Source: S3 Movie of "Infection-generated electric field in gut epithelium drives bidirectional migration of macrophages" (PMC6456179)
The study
The authors measure electrical signals in the mouse gut lining during Salmonella infection, and test in culture how mouse macrophages behave in an applied electric field (EF), with or without bacteria inside them.

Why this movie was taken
It compares four groups of mouse bone marrow-derived macrophages filmed under identical conditions in an EF of 4 V/cm, about 16 h after challenge. Top left: unchallenged control (Ctrl). Bottom left: given fluorescent microspheres similar in size to bacteria (blue). Bottom right: given wild-type Salmonella Typhimurium expressing mCherry (red, WT). Top right: given the ΔinvA mutant expressing GFP (green), which lacks a working SPI-1 type III secretion system and cannot inject its effectors into cells. Grey is phase contrast. The header shows the field: cathode (-) at left, anode (+) at right. One frame every 5 min; the printed clock (h:min:s) runs from 00:00:00 to 02:35:00 in the usable frames; the caption gives 3 h. Scale bar 50 µm.

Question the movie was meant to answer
How do macrophages in each group behave in the field, and does it matter what they have taken up or whether the bacteria have SPI-1?

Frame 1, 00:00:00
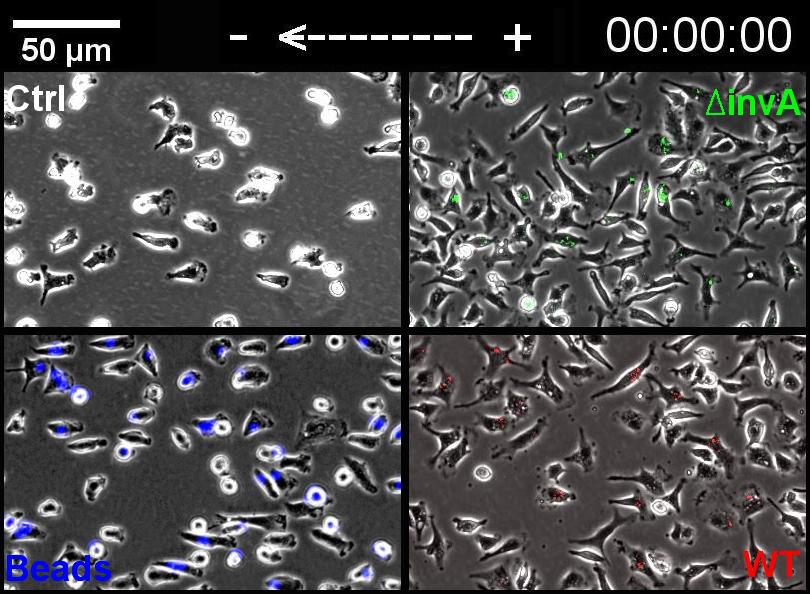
These are mouse bone marrow-derived macrophages, phagocytes that crawl by pushing out an actin-rich front and retracting a myosin-driven rear. In other cell types, a steady field biases this polarity (galvanotaxis), probably by redistributing charged membrane proteins and signalling through PI3K and related pathways; the direction, to anode or cathode, depends on the cell. The experiment asks whether cargo changes that response. Beads test engulfment alone, while ΔinvA, which macrophages can still take up by phagocytosis, tests whether SPI-1 effectors are needed.

At the start, many control macrophages already have a broad, dark, ruffled end toward the anode and a tapered tail toward the cathode, alongside rounded, phase-bright cells that are weakly spread. Several bead-laden cells share this axis, with label filling much of the cell body. This could mean that the field was on before the clock started, but one frame shows shape, not movement. Macrophages in both Salmonella groups are more spread, with several processes and no obvious common axis. Their bacteria appear as small mCherry or GFP puncta in only some cells, so apparently unlabelled neighbours may be uninfected or carry too few bacteria to see. Cell density also differs, being highest with ΔinvA, so crowding could affect later comparisons.

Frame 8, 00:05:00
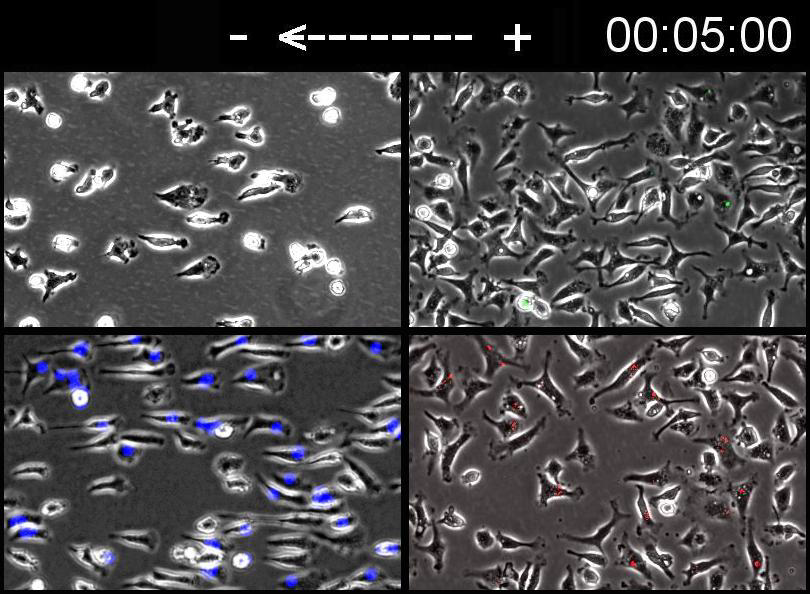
The control and bead-laden macrophages are turning polarity into movement toward the anode. In controls, the ruffled front advances and the tapered rear follows by several micrometres, roughly 1 µm/min, and one rounded cell has spread into the same front-to-anode shape. The bead-laden cells change most: many have stretched parallel to the field, with a broad anodal end and a long thin tail toward the cathode, and most carry their cargo 2 to 3 µm anodally. Their fronts probably protrude faster than their rears detach. Engulfed cargo alone therefore does not block the response. Five minutes is short for so much remodelling, though, so more time may have passed in this group than the clock says.

Both Salmonella groups also reshape heavily, but with processes at many angles and little net travel; a few mCherry patches edge toward the cathode. So far they fail to align rather than fail to move, in ΔinvA as well as WT, but one interval cannot settle direction.

Most ΔinvA GFP puncta vanish together, which suggests a focus or detection change rather than sudden bacterial killing, so loss of GFP cannot be read as clearance.

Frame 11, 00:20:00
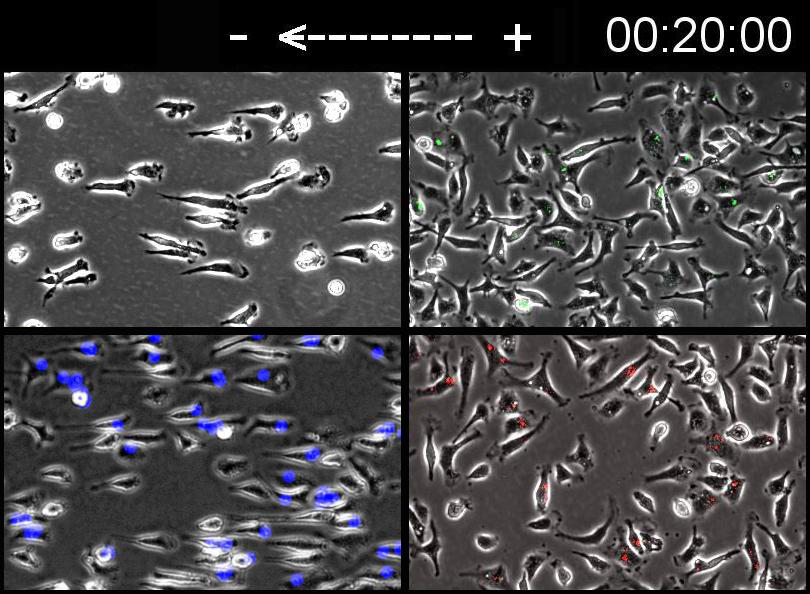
The control macrophages are strengthening their anode-facing polarity. In several, ruffled fronts advance steadily while tail tips barely move, so the cells become long and thin. This supports the earlier idea that protrusion, probably actin-driven, outpaces rear detachment. Ragged or multipolar neighbours also settle onto the same axis, and some rounded cells spread, while one unspread cell stays put. That argues against fluid flow or electrical force simply dragging cells along.

Many bead-laden cells keep this alignment and carry their cargo slowly toward the anode, although others stall, perhaps through adhesion or crowding.

Macrophages in both Salmonella groups continue to reshape without a shared axis. One multipolar WT-containing cell becomes a spindle across the field and shifts slightly toward the cathode, but neighbours do not clearly follow. They can remodel, yet their polarity is not aligned to the anode.

ΔinvA GFP returns across many cells at 10 min, then weakens again, so its brightness follows detection rather than the number of bacteria.

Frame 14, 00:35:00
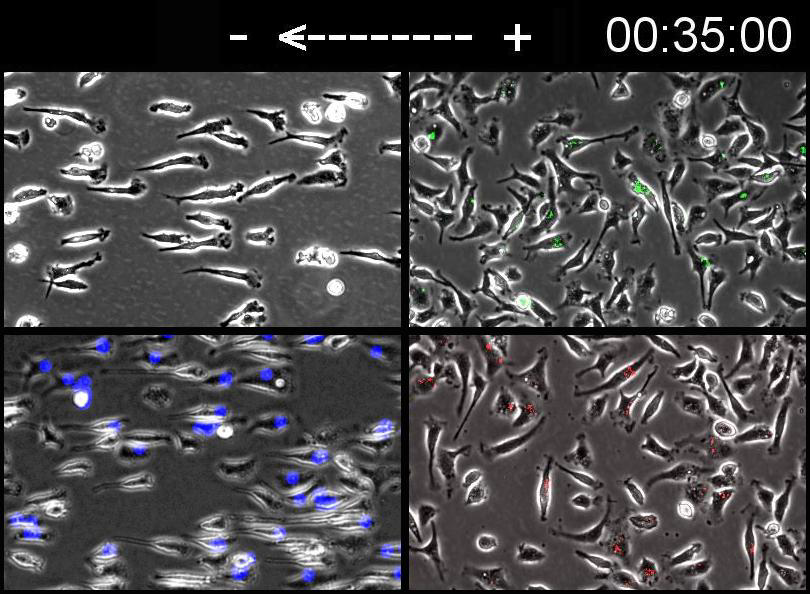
The control macrophages are still being recruited into anode-directed migration, including some that were barely spread. One rounded cell flattens into a tapered cell within five minutes, another briefly rounds and respreads on the field axis, and two overlapping cells separate into parallel spindles. One recruit pushes its front toward the anode first, and its tail follows only late, so rear retraction can catch up. Other tails stay anchored, and one long cell stalls near a neighbour.

Bead-laden cells keep the same polarity, though only some carry their cargo noticeably toward the anode.

A different bias may be emerging with WT Salmonella: mCherry in at least two cells moves steadily toward the cathode, while other labelled cells stay put and the spindle lying across the field persists. This strengthens the earlier hint of cathodal movement, but not yet as a group response. ΔinvA macrophages remain mixed: one GFP-rich cell shifts toward the cathode and another slightly toward the anode. GFP again dims and recovers broadly, so its brightness does not track bacterial load.

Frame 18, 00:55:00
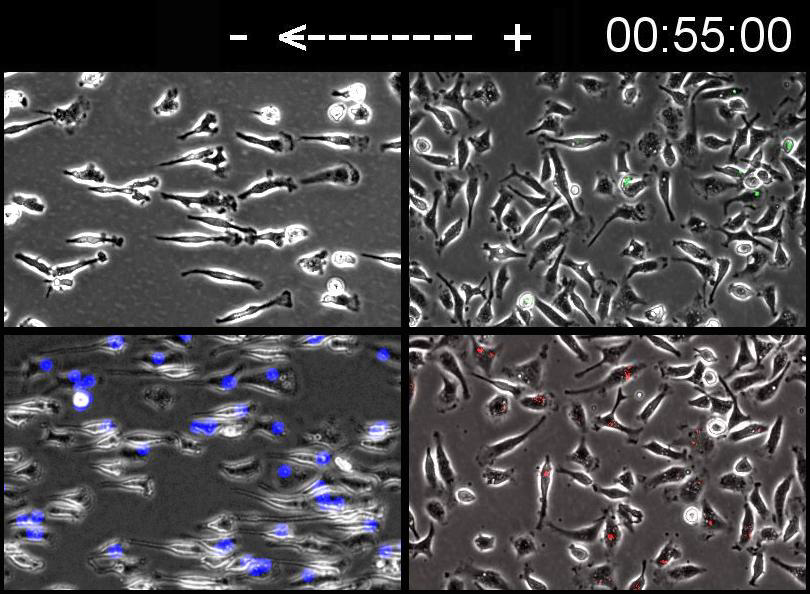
The control macrophages now repeatedly renew their fronts and detach from neighbours while keeping their anodal direction. An overlapping pair separates: one cell becomes a long spindle with a fanned anodal end, and its partner runs ahead much faster until it touches a compact cell that had barely moved. That cell rounds up, and both then advance anodally, the rounded one by about 15 µm, so contact or loosened adhesion may have released it. Another cell appears to round up, respread on the field axis and round again, so adhesion can lapse without erasing the bias. Not all respond: one long cell loses its ruffles and stalls.

Bead-laden cells stay aligned but travel slowly. Most edge their cargo anodally, by about 2 µm on average in 20 min; one carries it about 10 µm, while a few slip back, so polarity and speed are separable.

The cathodal bias with WT is firmer: mCherry in several separated cells shifts that way while unmoving neighbours rule out drift. The spindle across the field barely moves, so alignment is not required. In ΔinvA, one cell advances cathodally as its long anodal process shortens, and a GFP-rich cell shifts similarly while contracting. This hints that SPI-1 may be dispensable, though most neighbours remain uncoordinated.

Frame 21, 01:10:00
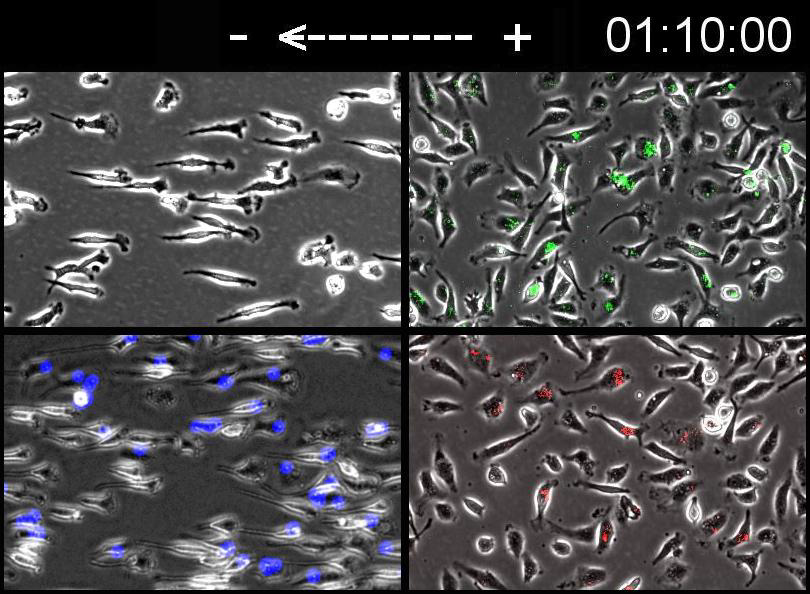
The control macrophages are cycling between separation, collision and reshaping without losing their anodal bias. An apparently overlapping pair forms one long outline, then a leading cell pulls clear and reaches the next cell, while the other remains elongated behind it. Near the anode, the earlier runner joins weakly spread cells, and the cluster loosens. One small cell advances while repeatedly rounding and respreading, yet a rounded neighbour stays put, again arguing against passive drag. Elsewhere a long cell draws its front back slightly and stalls.

Several bead-laden cells carry cargo clearly toward the anode while neighbours hold position, so engulfment still permits directed travel.

With WT, some mCherry-bearing cells keep moving cathodally, but one multipolar cell becomes a spindle and shifts its label anodally, and the cross-field spindle contracts along its own length. The earlier "firmer" bias therefore remains a tendency, not a uniform response. ΔinvA cells stay mixed: GFP-rich cells make small shifts both ways, leaving the SPI-1 question open.

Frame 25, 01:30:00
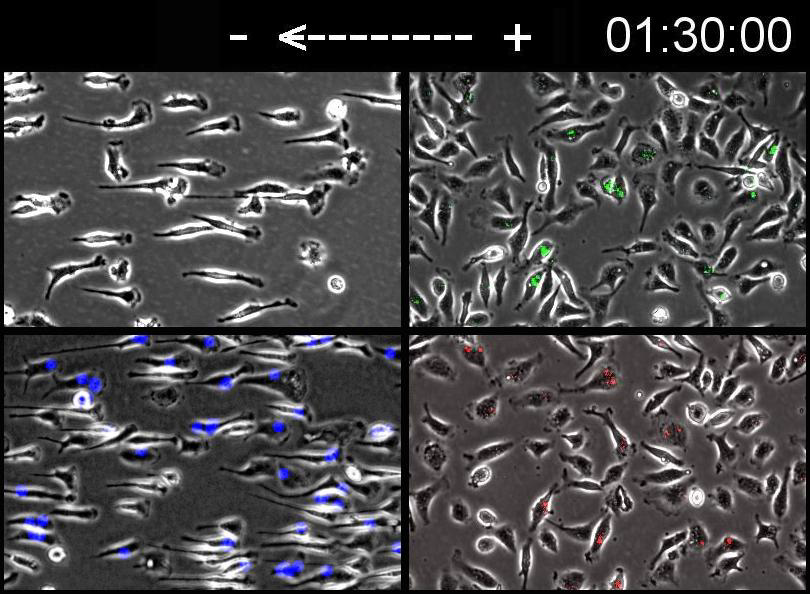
The control macrophages keep moving toward the anode through several shape programmes. One front advances steadily while its tail tip stays put, roughly doubling cell length, so protrusion again outruns rear release. A compact neighbour travels just as steadily, rounding and respreading on the way. Another stretches across the field yet still moves anodally past a flat, slow cell, so elongation along the field is not required. Members of the loose cluster leave anodally; its round cell stays.

One bead-laden macrophage rounds, respreads on axis and carries its cargo far toward the anode, so this cycle survives engulfment. Another fans its front while its cargo barely moves.

Both Salmonella groups now look more coherent. Most traceable mCherry patches shift cathodally, and several GFP-rich ΔinvA cells make smaller cathodal shifts, while debris or round cells stay fixed, ruling out drift. Outlines remain poorly aligned. This strengthens the case that a cathodal bias does not need SPI-1 injection, probably reflecting altered field sensing or polarity, though the ΔinvA displacements are small.

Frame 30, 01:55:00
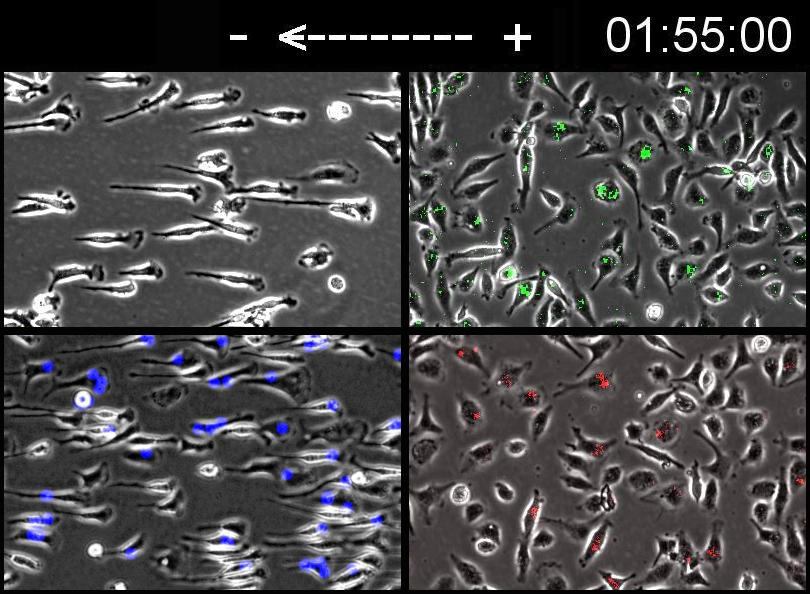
The control macrophages show that anodal travel does not need a long, spread shape. A compact, phase-bright cell that began stretched across the field moves anodally at nearly 2 µm/min and catches up with an elongated neighbour that has barely advanced. A second compact cell pulls away from its overlapping partner, which then stalls. Probably these rounder cells hold the substrate less firmly. One very long cell carries its front well ahead, while two rounded cells stay put.

Bead-laden cells keep their polarity, shifting their cargo about 3 µm anodally on average.

The cathodal bias is now a group behaviour in both Salmonella groups. Seven of eight trackable patches with each strain move that way by more than 1 µm, almost 4 µm on average, and unlabelled neighbours do likewise. SPI-1 injection therefore looks unnecessary. The ΔinvA macrophages are also turning across the field: many spindles now lie roughly perpendicular to it, and one moves sideways toward the cathode. Many galvanotaxing cells align this way (PMC12193095), so these cells probably still sense the field rather than having lost guidance; WT shows at most a hint of it. What separates infection from beads remains unknown; altered surface charge is one possibility.

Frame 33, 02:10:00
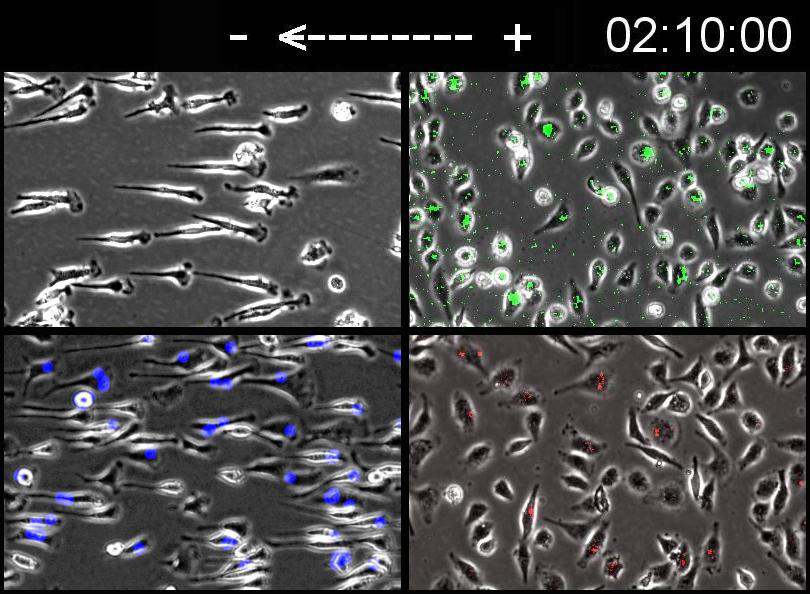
The ΔinvA macrophages abruptly give up their spread shape. By 02:00 many withdraw their processes, and by 02:10 much of the group is compact or phase-bright, whether GFP-labelled or not, although a few spindles persist. Such synchrony suggests a shared stress or loss of adhesion, perhaps with actomyosin contraction, rather than bacterial load in each cell; death cannot be judged yet. GFP patches mostly shift cathodally, but retraction alone can move cargo, so this interval adds little to the SPI-1 question. GFP speckle appears field-wide, even between cells, so it cannot be read as bacterial release.

The WT group stays spread but quietens at the same moment: its reshaping between frames falls to about half, and its cathodal creep slows, with only some mCherry patches still edging that way. Controls and bead-laden cells show no such change, so something may have disturbed both Salmonella groups, unless the frame timing changed there.

In controls, the very long cell keeps pulling anodally until its tail lets go, leaving a faint strand: rear release finally follows protrusion. A compact cell rounds, spreads across the field and rounds again, still advancing anodally. Bead-laden cells stay aligned, and most edge their cargo anodally by about 2 µm.

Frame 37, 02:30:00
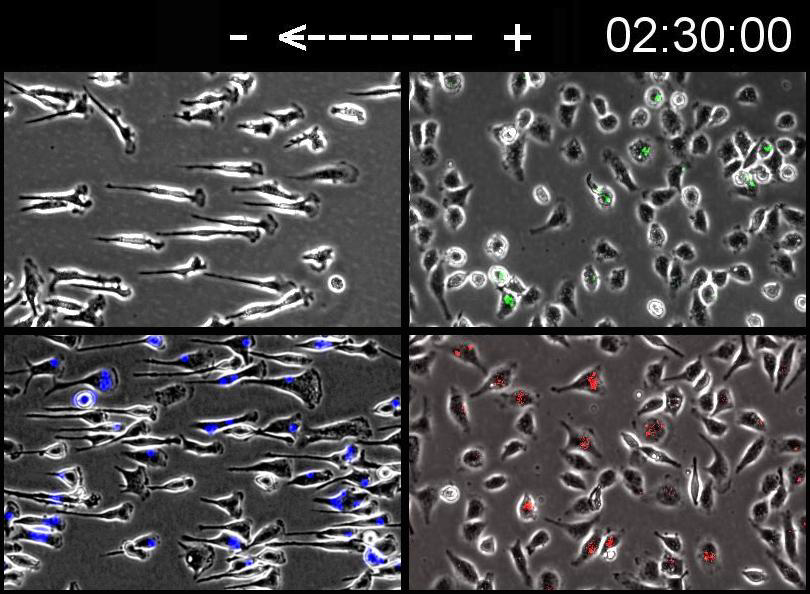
The ΔinvA macrophages survive their abrupt contraction as attached cells: most remain compact, but several have re-extended short processes, and none of the cells I can follow is swept away. That favours temporary loss of spreading over mass detachment, though viability is untested. Labelled and unlabelled cells alike still creep cathodally, by about 2 µm on average in 20 min and almost never anodally. Others hold position, so the field of view is not drifting, but passive displacement of weakly attached cells cannot be excluded. Background GFP speckle flares and then almost vanishes, confirming it as a detection effect.

With WT, most cells, mCherry-labelled or not, also edge cathodally past stationary debris, again by about 2 µm. One labelled cross-field spindle contracts into a short, bright body, so its drive and shape remain unlinked.

Controls keep cycling. A rounded cell lying against a long neighbour fans out within five minutes, then outruns it anodally, while the longest cells barely advance, probably held by their tails. A bright cluster spreads into parallel, anode-facing cells.

Bead-laden cells mostly shift cargo slightly anodally; a rounded one appears to travel further. Cargo alone still does not reverse direction.

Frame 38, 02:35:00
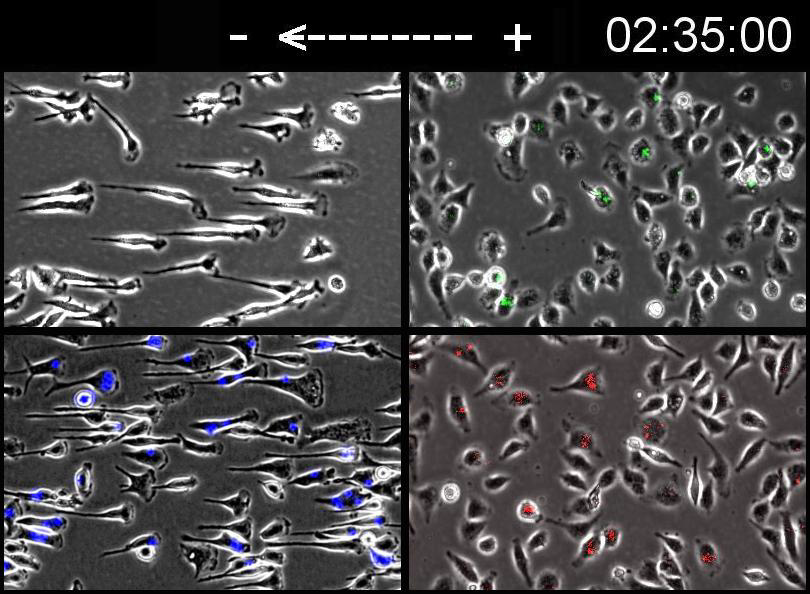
The control macrophages are still renewing their anodal fronts. Two small neighbours fan out and advance, and a third withdraws its tail, rounds up and still shifts anodally, so rear release again accompanies travel. A long cell instead bends its front across the field toward a neighbour's trailing tail and gains little ground, probably through local contact. Steering therefore remains flexible within the overall bias.

One bead-laden cell turns compact and carries its cargo clearly anodally, while most others hold position.

With WT, one labelled cell finishes rounding up, but the group does not measurably move. The ΔinvA macrophages are livelier: several flatten and put out ruffles again, supporting partial recovery, and about a third of the cells I can follow shift more than 1 µm cathodally against one anodally, though respreading alone can move a cell body. The bias rests on slow, cumulative displacement rather than on any one step.

Overall, engulfed beads leave anodal polarity intact, whereas Salmonella-challenged cells lose anode-facing alignment and creep cathodally, with or without SPI-1. The ΔinvA evidence is cleanest before the late contraction; the mechanism remains untested here.

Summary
Control macrophages polarise toward the anode, extending a ruffled front and trailing a tapered rear. Many are already polarised at 00:00, and by 00:35 most are long and field-aligned. Fronts often outrun anchored tails; travel then resumes as tails release or cells round up and respread. Some rounded neighbours stay put, which argues against passive drag.

Bead-laden macrophages elongate by 00:05 and keep the same anode-facing polarity to the end. Their cargo moves anodally at only about 0.1 to 0.2 µm/min, so alignment does not guarantee speed.

Macrophages challenged with WT or ΔinvA Salmonella reshape throughout and never share the anode-facing axis. A cathodal tendency emerges with WT from about 00:35 and becomes a group behaviour in both by 01:30 to 01:55, when labelled and unlabelled cells move cathodally at about 0.15 µm/min past fixed debris or cells. From about 01:45 ΔinvA spindles also turn across the field. From 02:00 many ΔinvA cells contract abruptly and some later re-extend, while WT reshaping falls to about half. Such patterns fit altered field sensing or polarity after Salmonella challenge, but no molecule in that pathway is visible here.

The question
The movie answers this largely. Controls and bead-laden cells align toward the anode (00:35, 01:10, 02:35), so engulfed cargo alone does not abolish or reverse polarity. Both Salmonella groups lack that alignment and creep the other way: between 01:30 and 01:55, seven of eight trackable labelled patches with each strain moved cathodally, as fast as bead cargo moves anodally. ΔinvA matched WT before its contraction, suggesting that SPI-1 injection is not required. Limits remain: few labelled cells can be followed, some move anodally or hold position, density differs, ΔinvA frames change unevenly so its rates are approximate, its later shifts could be partly passive, and there is no field-off control. Tracking replicate fields would settle the rates.

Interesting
1. Macrophages without visible bacteria also lack anodal alignment in both Salmonella groups, and they too move cathodally by 01:30 to 01:55. Bacterial products or signals from infected neighbours could alter polarity, or bacteria could be undetected. The pattern is clear; the cause is uncertain. Test LPS, killed bacteria and conditioned medium, and sort cells by verified bacterial load.

2. Shape and direction come apart. Control macrophages move anodally while compact or stretched across the field (01:30, 01:55), whereas ΔinvA cells turn across the field while moving cathodally. Many galvanotaxing cells lie perpendicular to the field (PMC12193095), so the ΔinvA cells may still read it with altered polarity. I am fairly confident of the behaviour, less of the interpretation. Image actin and PI3K reporters, reverse the field, and vary adhesion or myosin activity. The paper's neuraminidase movie shows that enzyme-treated cells largely fail to align, so surface sialic acid is worth comparing between groups.

3. ΔinvA macrophages contract almost together from 02:00, whether labelled or not, and some partly respread; WT cells quieten at the same time, controls and bead-laden cells do not. A disturbance shared by the Salmonella groups seems likelier than a genotype effect; the contraction is certain, its cause is not. Repeat with exchanged chambers, a field-off control, viability dye, and pH and temperature monitoring.

